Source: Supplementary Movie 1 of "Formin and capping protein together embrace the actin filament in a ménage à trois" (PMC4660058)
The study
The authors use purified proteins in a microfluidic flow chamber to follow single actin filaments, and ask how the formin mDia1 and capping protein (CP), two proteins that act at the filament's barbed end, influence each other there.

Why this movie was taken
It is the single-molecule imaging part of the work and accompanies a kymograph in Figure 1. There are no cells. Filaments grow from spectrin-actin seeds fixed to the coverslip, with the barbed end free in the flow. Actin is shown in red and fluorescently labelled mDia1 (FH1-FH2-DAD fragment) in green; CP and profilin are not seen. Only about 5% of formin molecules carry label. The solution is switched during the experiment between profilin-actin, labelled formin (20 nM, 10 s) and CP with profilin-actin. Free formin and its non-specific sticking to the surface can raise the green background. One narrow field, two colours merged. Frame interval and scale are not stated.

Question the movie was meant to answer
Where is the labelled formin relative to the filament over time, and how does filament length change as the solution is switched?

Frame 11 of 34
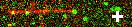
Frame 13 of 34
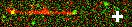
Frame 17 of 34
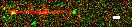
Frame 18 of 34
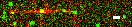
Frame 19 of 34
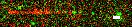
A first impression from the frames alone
MDia1 stays on a barbed end that has stopped growing. Frames: after three advancing steps (8-11) the tip and its formin spot hold one position through about 17 intervals, with no shortening and no loss of the spot. Knowledge: CP blocks subunit addition, and formin and CP were classically treated as mutually exclusive. Inference: CP has joined an end that formin still occupies. CP is unlabelled, so the co-occupancy is not seen directly. The later joint movement of spot and actin makes adsorption of the tip to glass a poor alternative.

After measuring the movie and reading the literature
Formin stays on a capped, stalled actin filament
On the one filament filmed, a glowing formin molecule rides the growing tip, stays there while growth stops, then rides on at a similar speed, which is what the movie was published to show.

Three tests this claim needs cannot be run here: CP is unlabelled, there is no movie without CP, and no neighbouring filament is in view. What follows rests on one filament and one arrest.

The observation is real. The labelled mDia1 spot advances with the actin tip by 8-11 px per frame in frames 8-11, then holds x=74.10 in 18 of 18 frames, 11 to 28, with a scatter of 0.26 px and no slope. Its position is unchanged when CP is removed. Actin ends at the spot throughout. From frame 29 it moves again at 8-10 px per frame, traced to frame 33, with actin filling in behind. The spot dims by about a tenth during the pause but shows no loss; elsewhere a glass-stuck spot does vanish, so loss would be seen. Frame 34 is uncertain.

That CP joined an end still held by formin is inferred. Timing fits: the stop comes five frames after CP enters and outlasts it by twelve. Speeds before and after are similar, near the published formin rate. The paper's populations carry the causal weight: arrest rate is linear in CP, with 27-36 filaments per concentration, and all of 76 anchored-formin filaments stopped in CP.

The main rival is a tip caught on glass. A stuck spot lay about 4 px away until frame 9, the paused tip is about as still as two glass spots, and it tends to be stiller than the moving tip (F-test p=0.077). Against this, a permutation test gives p=0.21, robust scatter is larger than for the glass spots, and the stuck spot had gone before the tip arrived. Jitter does not settle it. Stops without CP, possibly photodamage, are known.

Supplementary Movie 2 shows two halts and a restart on one filament, annotated by the authors as capping, but its formin is invisible.

Nothing here is new. The text states that growth was arrested while fluorescent formin stayed on the end and that the same molecule resumed, citing this movie; Fig. 1c plots this filament. The nearest other paper, PMC4660045, saw labelled CP and mDia1 together on 171 stalled ends, which is the first reader's proposed check.

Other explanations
1. Tip pinned to glass (about 0.05). For: the paused tip is about as still sideways as two glass spots (sd 0.29 vs 0.35 and 0.38 px; p=0.74 and 1.0); variance moving/paused is 2.9, F-test p=0.077, a trend towards a stiller paused tip; and a stuck spot lay about 4 px away in frames 6-9. Against: permutation p=0.21, Levene p=0.29 with 7 moving frames; the robust (MAD) scatter is larger in the tip than in the glass spots (0.37 vs 0.15 and 0.23); actin just behind the tip wobbles more (0.60 px) than at the seed (0.26), though that signal is dimmer; the stuck spot had gone in frame 10; adding subunits at a glued end should buckle the filament (inference). Pinning alone is not excluded by jitter.
2. Photodamage or intrinsic formin pause (about 0.02). Occasional stops of mDia1-only ends are reported, possibly photodamage; a restart at similar speed fits poorly.
3. Formin exchanged or CP-only capping with a stuck formin (about 0.01). Frame 18 brings a one-frame burst of spots, so exchange between frames cannot be strictly excluded; but the spot is there in every frame and later moves with actin.
4. Actin supply fault (under 0.01): profilin-actin is on throughout in Fig. 1c, no neighbour to check.

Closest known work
PMC4660058 (source, opened): same filament, same claim; nothing is left as new. PMC4660045 (opened, passages): published the same day; labelled mDia1 and labelled CP together on 171 stalled ends, zero growth, resolved by loss of either; differs in seeing CP directly and in mDia1 sliding. PMC10326068 (opened, passages): uses the same complex; differs in adding twinfilin.

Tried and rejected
Automatic red step-fit of the tip: noisy, replaced by green fits and red occupancy bins. Path tracker stuck on the x=93 spot in frames 31-34, corrected by local fits. Slow creep or a shift when CP leaves: none. Pinning by jitter: inconclusive. Loss of the spot during the pause: none, although dimming is significant; a glass spot at (33, 23) was lost at frame 29, so the method can see loss.

